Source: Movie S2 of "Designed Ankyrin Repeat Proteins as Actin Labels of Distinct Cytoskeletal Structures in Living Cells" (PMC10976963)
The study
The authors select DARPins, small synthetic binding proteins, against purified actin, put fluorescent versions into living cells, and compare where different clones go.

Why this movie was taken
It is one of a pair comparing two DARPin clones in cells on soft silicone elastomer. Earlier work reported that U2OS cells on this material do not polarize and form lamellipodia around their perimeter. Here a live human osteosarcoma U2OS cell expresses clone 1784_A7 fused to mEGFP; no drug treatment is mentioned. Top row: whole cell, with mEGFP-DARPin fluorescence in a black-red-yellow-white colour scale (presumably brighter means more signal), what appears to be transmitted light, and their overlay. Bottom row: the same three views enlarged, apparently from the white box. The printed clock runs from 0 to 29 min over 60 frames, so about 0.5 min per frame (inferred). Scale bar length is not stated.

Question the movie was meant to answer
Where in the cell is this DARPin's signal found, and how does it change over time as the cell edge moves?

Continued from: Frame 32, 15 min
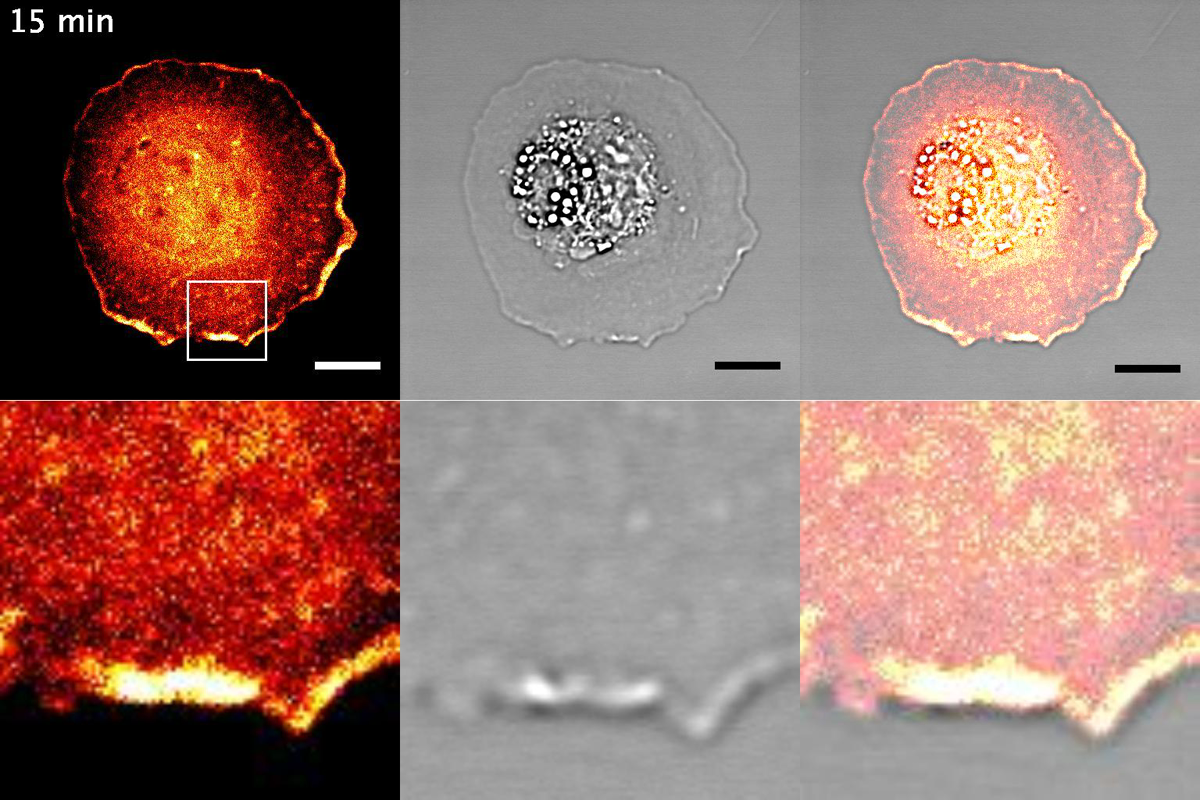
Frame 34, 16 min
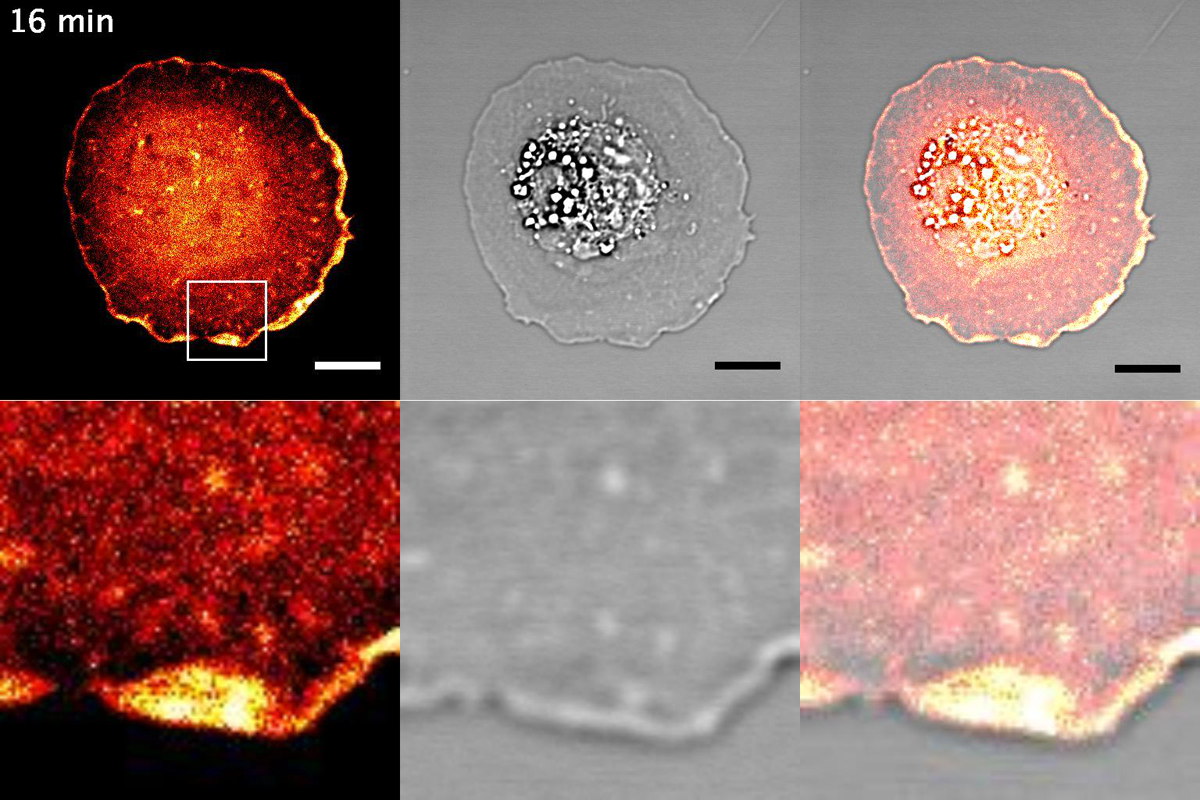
The straight fold collapses and the same stretch protrudes again, within about a minute. First, most of the DARPin-rich bar thins to a dim, ragged, slightly withdrawn rim, while an intense oblique patch with a compact transmitted-light ridge remains beside the lobe's tip, probably a remaining or newly lifted ruffle. By 16 min that ridge has subsided. The margin has advanced past the former bar and joined the pointed lobe in a smooth front, backed by a broad DARPin-rich wedge. Transmitted light shows only a modest ridge along this front, so renewed assembly of dense lamellipodial actin explains the wedge better than folding. It tapers to a narrow gap beside the flank, whose rim has partly refilled.

On the cell's right side, the pointed projection shrinks into small spikes, while a broad band builds at the lower right. Several DARPin-rich puncta behind the rim now coincide with transmitted-light spots; they may be actin-associated vesicles or small surface folds, and a focus shift may have made them clearer.

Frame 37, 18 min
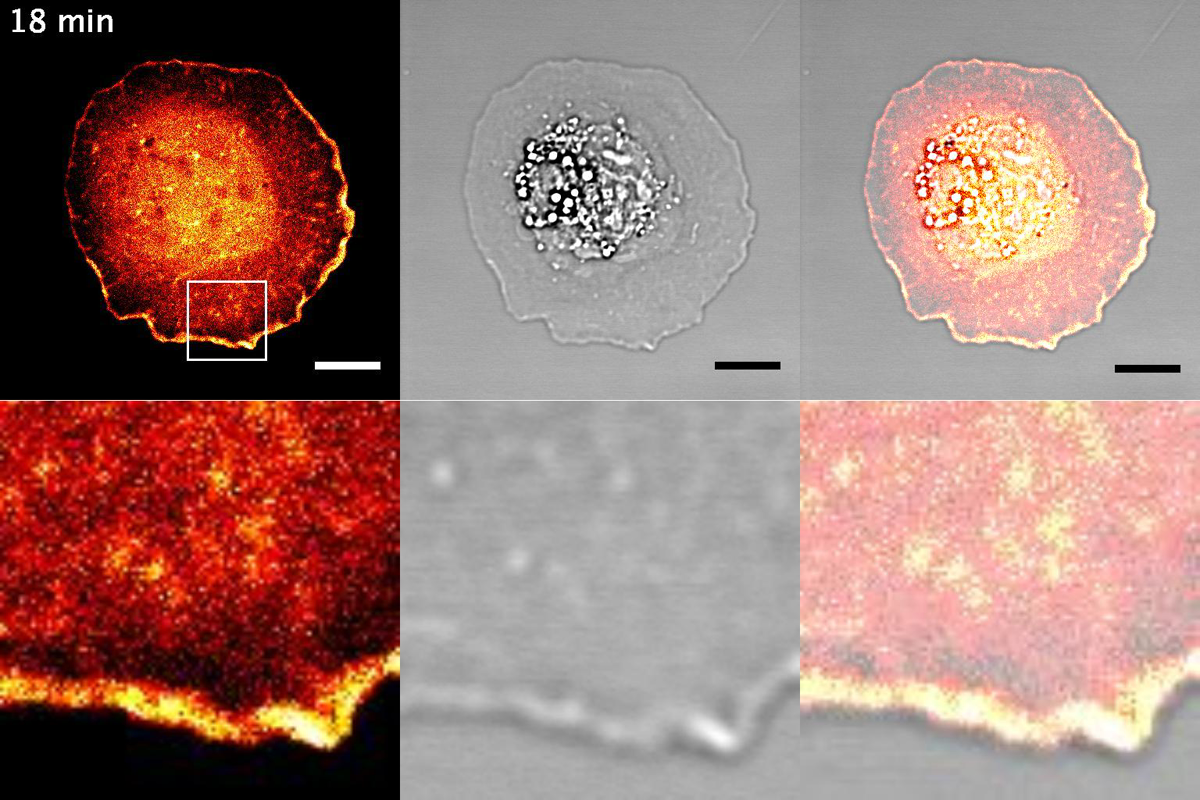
The two sides of the lobe now swap states, folding and renewed protrusion, within about a minute and a half. The 16 min wedge stops advancing as a unit. Its side toward the flank narrows and draws back slightly into an intense DARPin rim with a strong transmitted-light ridge, while its other end keeps moving outward and the lobe's far side pushes out behind a broad band with only a faint ridge.

About half a minute later the pattern reverses: the flank rim is dim, ragged and gapped, and the far side has withdrawn into a bright, steep ridge ending in a point. By 18 min a continuous rim refills the flank and creeps outward, while the opposite fold subsides to a compact patch as the point shifts along the perimeter.

Again signal loss follows folding, and refilling accompanies protrusion. Probably each lifted ruffle flattens or its actin disassembles before assembly restarts at the margin, although half-minute sampling cannot tell these apart.

Elsewhere, the right-side spikes merge into a blunter lobe, the lower-right band narrows, and a step deepens at the lower left. The cell stays unpolarized.

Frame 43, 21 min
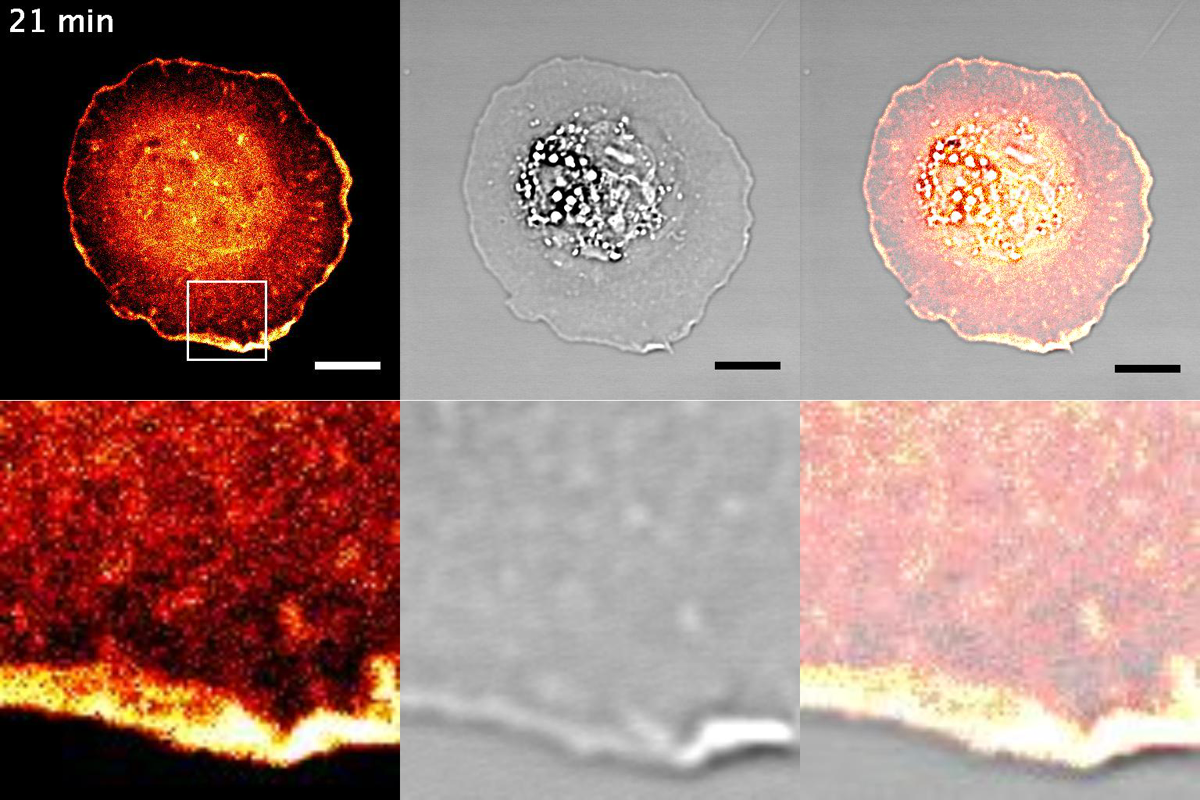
The flank and the lobe beside it go through another out-of-phase cycle. As the 18 min fold at the lobe's tip subsides, the lobe rounds outward behind a broad DARPin band. The flank instead narrows to a ridged rim by 19 min, then withdraws within half a minute to a dim, ragged margin with an intense, ridged fold at the step. By 20 min a thin rim has refilled further out. It then broadens and advances, so the flank completes a cycle in about two minutes, probably as assembly again outpaces inward flow.

A DARPin-rich spot, matched in transmitted light, sits briefly behind the refilled rim, close to where the fold's inner end had been. This favours the ruffle-remnant explanation I offered for the spot near 12 min, though a short-lived vesicle remains possible.

By 21 min the flank's broad band has only a weak ridge, favouring dense lamellipodial actin, while the withdrawn lobe forms an intense bar with a very strong ridge, probably a thick fold.

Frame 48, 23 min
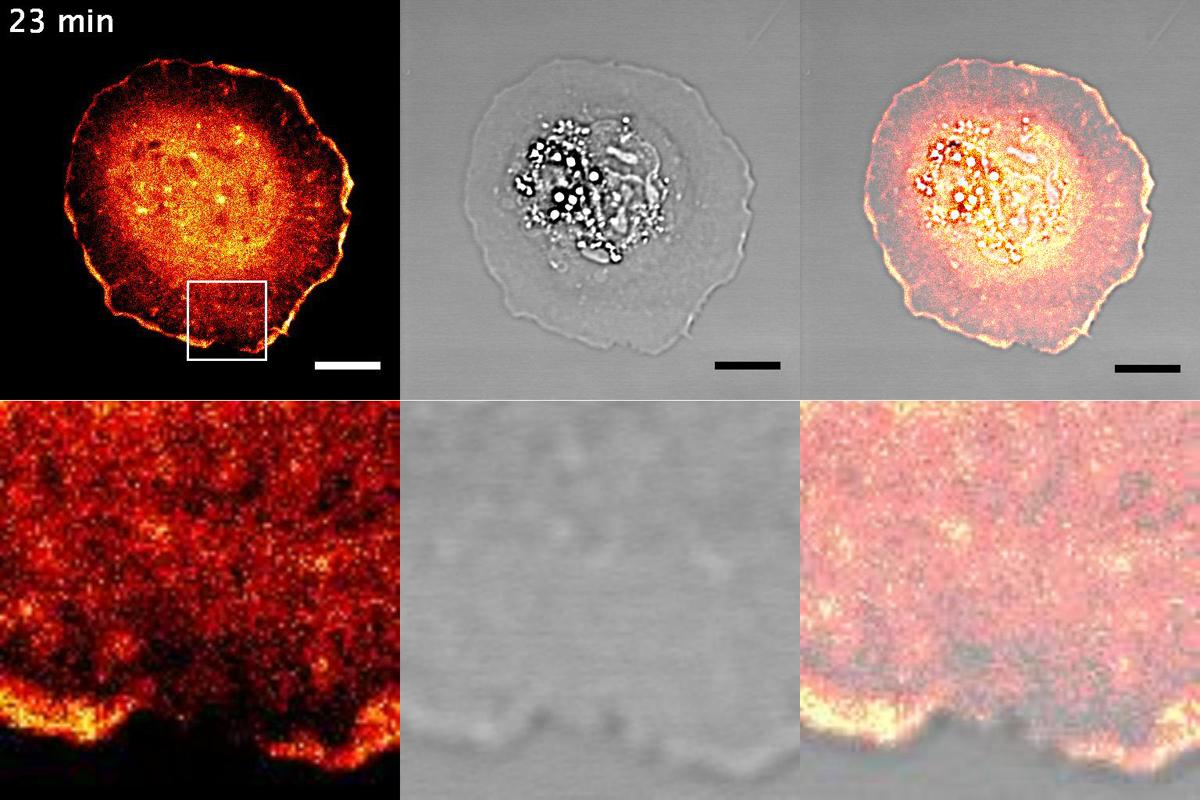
The fold that built up on the lobe collapses, and about two minutes later the neighbouring margin goes from folding to almost complete loss of rim actin. The lobe's bar first shrinks to a dim rim with a small bright remnant, then the lobe re-extends behind a DARPin band. The flank meanwhile withdraws into a narrow, ridged rim, leaving a step. Within half a minute the step fills, and a compact, intense fold sits at the junction before narrowing to a ridged strip.

By the end, that strip is gone. The margin there is withdrawn, ragged and almost free of DARPin, while transmitted light still shows a notched edge and both neighbours keep their rims. The network has therefore probably disassembled or flowed rearward faster than it was replaced. The signal is weak just behind the gap too, so any actin carried inward has not stayed dense.

Elsewhere, the lower-left step smooths out and the upper-right rim strengthens, again redistributing actin without polarization.

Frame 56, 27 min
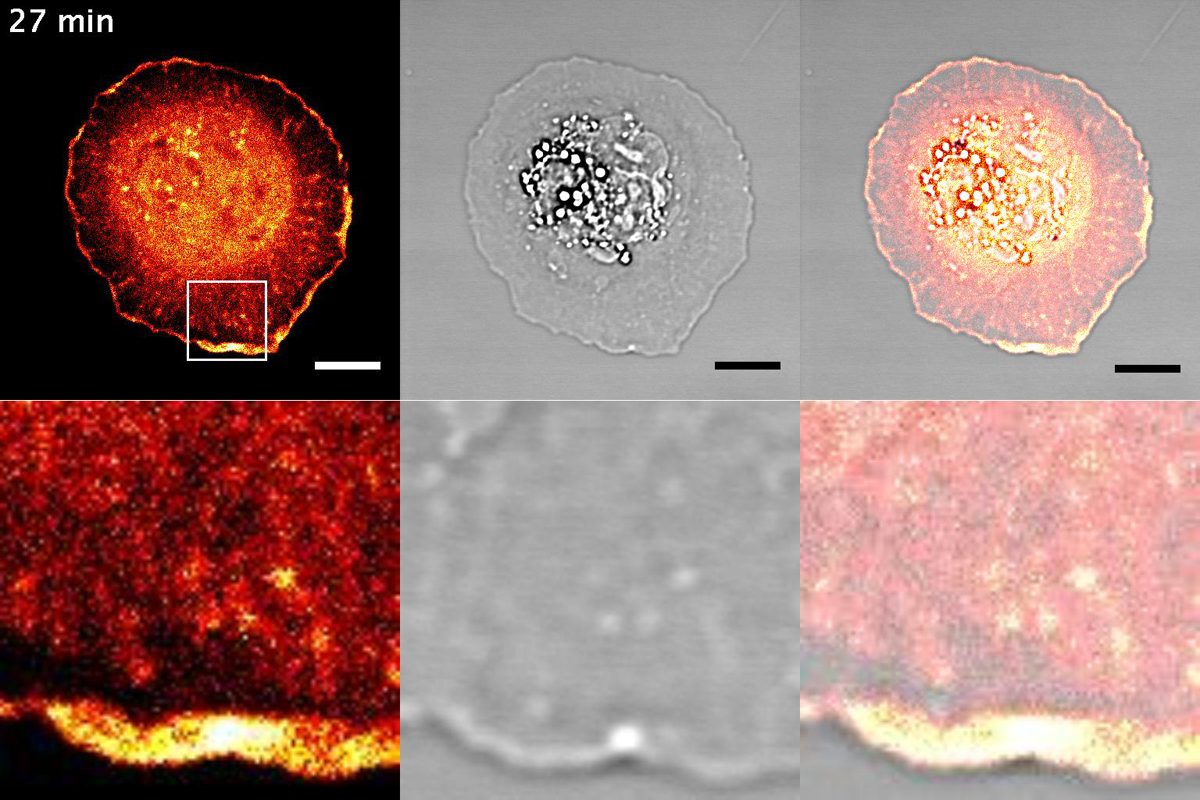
The gap of 23 min refills, and the enlarged margin then runs through one cycle nearly in step, whereas earlier its two lobes alternated. By 24 min a continuous DARPin rim spans the former gap; over the next minute it broadens and bulges outward with only a weak transmitted-light ridge, consistent with restored, probably Arp2/3-driven, assembly. Within about half a minute this band collapses into a narrow, very intense strip with a strong ridge along its length, probably a lifted or folded lamellipodium. Most of the strip has withdrawn, although its end toward the cell's right side has not.

By 26 min the ridge has subsided, leaving a bright patch at the margin and DARPin-rich fragments just behind it, some matched by transmitted-light spots. This further favours ruffle remnants for such spots near the edge. Deeper puncta at 27 min also match transmitted-light spots, but could be vesicles or surface folds.

The rim then straightens and broadens again. At a shallow notch, a compact, strong transmitted-light spot coincides with the brightest signal, so local thickness probably adds to actin there.

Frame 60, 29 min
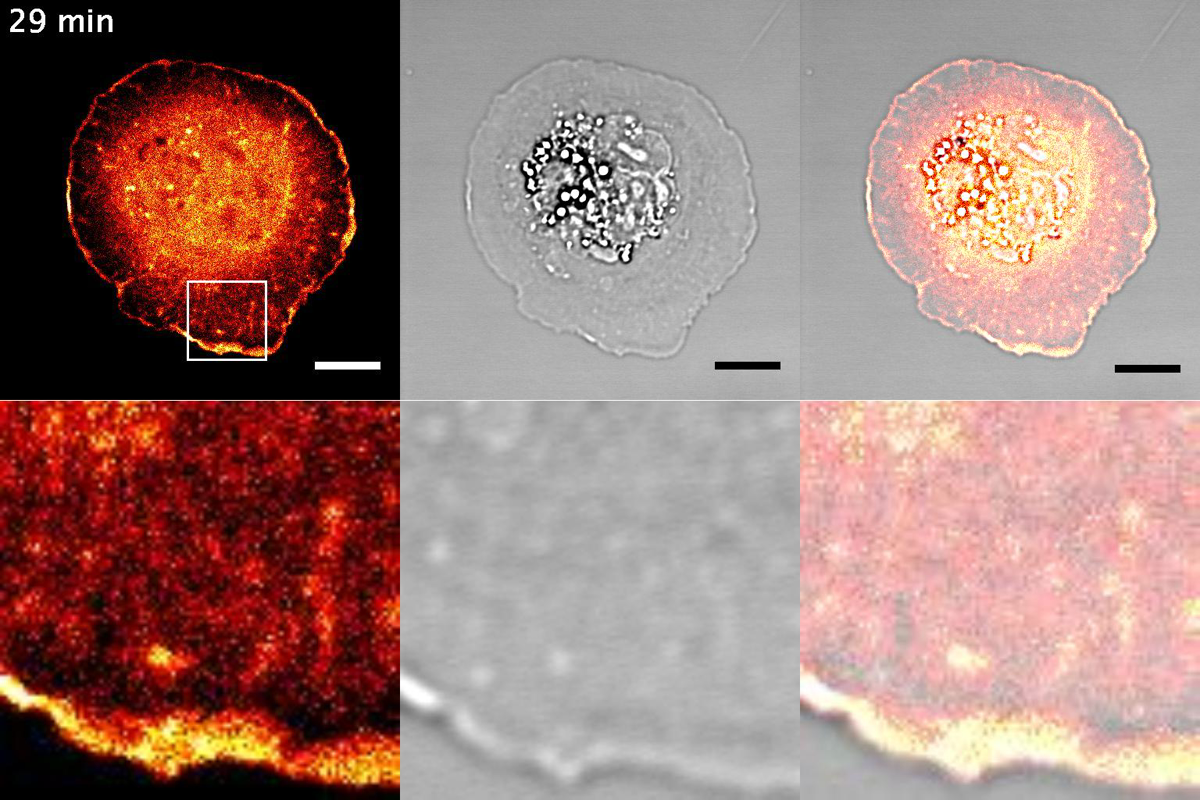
The margin falls out of step again, and the two sides of the enlarged edge go through opposite phases. By about 28 min the flank has drawn into a narrow bar with a strong transmitted-light ridge, probably a fold, while the neighbour toward the cell's right side extends behind a broad, weakly ridged DARPin band. Half a minute later a bright, ridged fold marks the notch between them, and the extended side begins to dim. It then thins to a ragged, nearly DARPin-free edge as the flank broadens. By 29 min a broad rim has refilled it, probably through renewed branched assembly, while the flank's far end has become steep, intense and ridged.

A radial DARPin-rich streak behind the refilled rim is longest at 29 min, but shorter signal lies along the same line from about 28 min. Transmitted light matches it only in part, so an actin bundle and a membrane fold both remain possible.

The lower-left step deepens and its rim dims. The cell still has no clear front and rear, yet it ends shifted: the enlarged margin lies roughly 6–15% of a cell width further out than at 0 min, and the opposite edge has pulled in by about 4%. Overall, this DARPin concentrates at the dynamic edge, with folding adding to its brightness.

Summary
This U2OS cell stays a broadly spread disc whose perimeter is made of semi-independent lamellipodial segments. Protrusion probably occurs where Arp2/3-driven assembly outpaces inward flow. The DARPin marks nearly the whole rim at 0 min, over a diffuse interior signal that is strongest in the thick centre. Throughout, the rim is broadest and brightest along the lower and right sides and thin and dim at the upper left.

In the enlarged sector, the margin repeatedly protrudes behind a broad DARPin band, often withdraws into a narrow, bright, ridged rim, then loses much of that signal and refills. An early stall and refill spans 1–3 min, folded withdrawals and recovery 4–8 min, and one full cycle takes about two minutes (19–21 min). Neighbouring lobes sometimes alternate, as at 13–14 and 17–21 min, but run nearly in step around 24–27 min. Rim signal is almost lost at 23 min, and again in one stretch just before 29 min, and returns each time. The cycles do not cancel out: this margin ends 6–15% of a cell width further out, mostly gained between about 7 and 20 min, without a clear front and rear developing.

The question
The movie answers this partly. Location is clear: the DARPin concentrates in a thin rim around most of the perimeter (0, 8, 13, 21 and 29 min), with a diffuse pool, puncta and short radial streaks inside. No prominent stress fibres or arcs are seen. In the paired movie a sister clone, 2356_E5, also fused to mEGFP, labels fibres, spares the nuclear region and leaves the thin edge dim, so the rim is not a general property of mEGFP fusions. That cell's edge is also quieter, so the comparison is not perfect.

The rim tends to broaden where the edge advances (3, 11, 16 and 20–21 min) and to narrow during withdrawal, when it may be intense and ridged (7, 15, 21 and 25–26 min) or nearly absent (2 and 23 min). Brightness alone therefore does not report protrusion.

Folding, thickness and focus shifts confound intensity, and without free mEGFP or a second actin marker in the same cell, this movie cannot establish which actin structures are bound.

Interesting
1. Segments protrude and withdraw over roughly one to three minutes, but irregularly: I find no fixed period, and the edge movements of stretches more than about a third of the enlarged margin apart are overall uncorrelated rather than opposite. An excitable lamellipodium restarted by random filament nucleation would behave this way, since a model of that kind predicts irregular repeats when supercritical perturbations are rare [PMC3914813]. I am confident of the repeats and local independence, not of the cause. Edge-velocity maps at faster sampling, with Arp2/3 or myosin II inhibition, would test it.

2. Bright, ridged rims predict signal loss. About 65% of them lose over a quarter of their displayed signal within half a minute, against about 10% of similarly bright rims without a ridge. Only about a third of the dimmest stretches follow a visible ridge, so actin can also go without a fold, or the fold falls between frames. Ruffles may lift and then flatten or disassemble, occasionally leaving DARPin-rich spots behind. I am confident of the sequence, less of the mechanism. Fast volumetric imaging with a membrane marker and a second actin probe would separate folding from actin loss.

3. The lower sector gains ground while the opposite edge withdraws by about 4% of a cell width, mostly between 5 and 13 min. Marks on the substrate show little drift in that direction, so the shift is real. Together with the brighter lower and right rim, it could be weak, slow symmetry breaking or a chance fluctuation. In spreading fibroblasts, new adhesions formed in the lamellipodium let the lamella advance even as the lamellipodium ruffles, withdraws and regrows [PMC2535565], which could turn such cycles into net gain here. Confidence in a lasting polarity is low from one cell. Longer movies of many cells with a paxillin marker would test it and show whether adhesions pin the steps.

